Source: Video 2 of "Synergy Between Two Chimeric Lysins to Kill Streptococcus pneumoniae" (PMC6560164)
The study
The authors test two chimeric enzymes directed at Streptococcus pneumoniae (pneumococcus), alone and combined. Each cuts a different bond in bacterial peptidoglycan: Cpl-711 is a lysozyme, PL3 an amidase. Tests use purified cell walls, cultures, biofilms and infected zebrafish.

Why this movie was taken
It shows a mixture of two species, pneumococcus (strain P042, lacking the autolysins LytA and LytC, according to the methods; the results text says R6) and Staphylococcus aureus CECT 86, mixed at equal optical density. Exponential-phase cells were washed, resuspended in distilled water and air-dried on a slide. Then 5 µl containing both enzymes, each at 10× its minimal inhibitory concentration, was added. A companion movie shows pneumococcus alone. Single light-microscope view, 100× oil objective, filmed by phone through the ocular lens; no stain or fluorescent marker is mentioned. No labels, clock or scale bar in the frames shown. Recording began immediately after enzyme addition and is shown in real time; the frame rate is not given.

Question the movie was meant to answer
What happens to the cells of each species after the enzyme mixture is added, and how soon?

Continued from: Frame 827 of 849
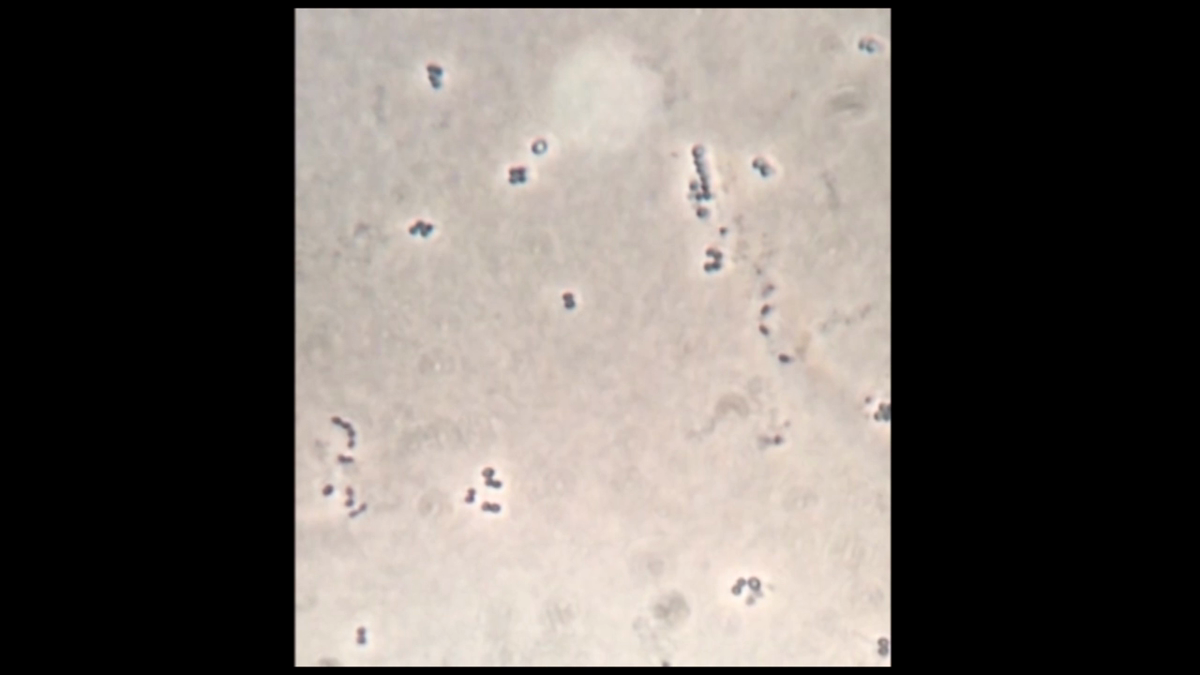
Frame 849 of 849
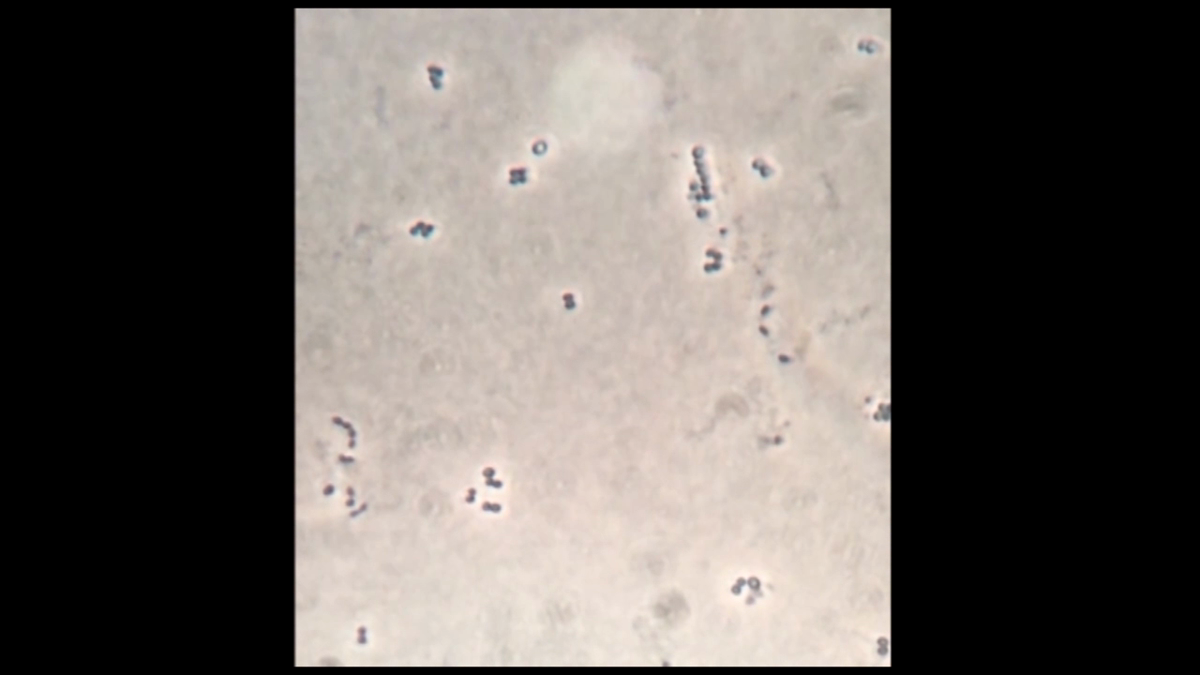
No further cell clearly begins to lyse in this closing interval. The second cell of the ring pair just above the S-shaped chain, already fading when the interval opens, pales further until it matches its emptied partner. It fades in place over some 30 frames rather than bursting in a few, so leftover cytoplasm probably leaks through a small breach.

The three dense segments of the S-shaped chain, the left-hand tangle and the end cell of the aggregate's linking chain keep their density. Over so short an interval, this cannot distinguish delayed lysis from tolerance or waning enzyme activity.

The movie ends with most chain-forming cells, presumed pneumococci, reduced to ghosts and the tetrads and compact clusters, presumably *S. aureus*, still dense. That outcome supports selective lysis, probably through choline-dependent wall binding, but shape alone identifies the species, and retained density does not prove that the surviving cells are viable.

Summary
Pneumococcus and *S. aureus* both contain turgor inside a peptidoglycan wall. Cpl-711 cuts the glycan strands and PL3 frees the stem peptides, so a weakened wall eventually gives way and cytoplasm escapes. Times here are frame numbers; if the phone recorded at about 30 frames per second, the movie lasts roughly 28 s.

At frame 1 most cells are dense. A lone coccus empties in place near frame 17, and lysis is clear in many chains by 137. By 243 it has fragmented most chains, and by 455 many are ghosts, including the outer arm of the S-shaped chain and the short right-edge chain. Slow cells fail one at a time to the end: the last is a pair left from the small ring above the S-shaped chain, whose members fade one after the other between about 787 and 849. Many losses are abrupt and scattered, as expected if each wall reaches its own breaking point; a few cells fade over tens of frames. Tetrads and compact clusters, presumably *S. aureus*, stay dense to frame 849. Choline-dependent binding, known from other work, probably explains the difference.

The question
Chain-forming cells, presumably pneumococci, lyse soon after enzyme addition, while the tetrads and compact clusters, presumably *S. aureus*, show no visible lysis. The first loss comes near frame 17 and many chains are affected by 137 (about 0.6 and 5 s at an assumed 30 frames per second); most chain cells are emptied by 773. Comparing frames 1, 243, 455 and 849 shows this best. The companion movie of pneumococcus alone supports the reading: it opens without isolated tetrads, nearly all its chains empty, and a few dense cells outlast it too.

The answer is partial. The contrast is clear, but shape alone identifies species, a few probable pneumococci remain dense, and absolute timing needs the frame rate. Both movies contain the enzyme pair, so without an enzyme-free control or single-enzyme arms neither enzyme's contribution can be separated, and density does not prove viability.

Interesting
1. Chain mates lyse at very different times. Division stage, wall thickness or teichoic-acid choline could set each threshold. The variation is clear, its cause a guess. Label new wall with a fluorescent D-amino acid, then relate wall age and division stage to lysis time under controlled flow.

2. Pale threads often outlast the cytoplasm, still tracing the chain to frame 849. Lysis may need only local breaches, perhaps at the septum, with residual wall keeping cells linked. I am fairly sure about the remnants, unsure about their composition. Stain wall and membrane together, and examine ghosts by electron microscopy.

3. Survivors are concentrated in the left tangle, whose upper short chain stays dense throughout, and a chain-like row in the mixed aggregate also persists. Shielding, attachment to the dried film, tolerance or, in the aggregate, misidentified staphylococci could explain this. Missing autolysins may also matter: in cultures, a strain lacking LytA and LytC was killed far less completely by PL3 than its parent R6 (PMC4963390). Confidence is low. Use species-specific labels and fluorescent enzymes, add fresh enzyme late, and test survivors for regrowth.

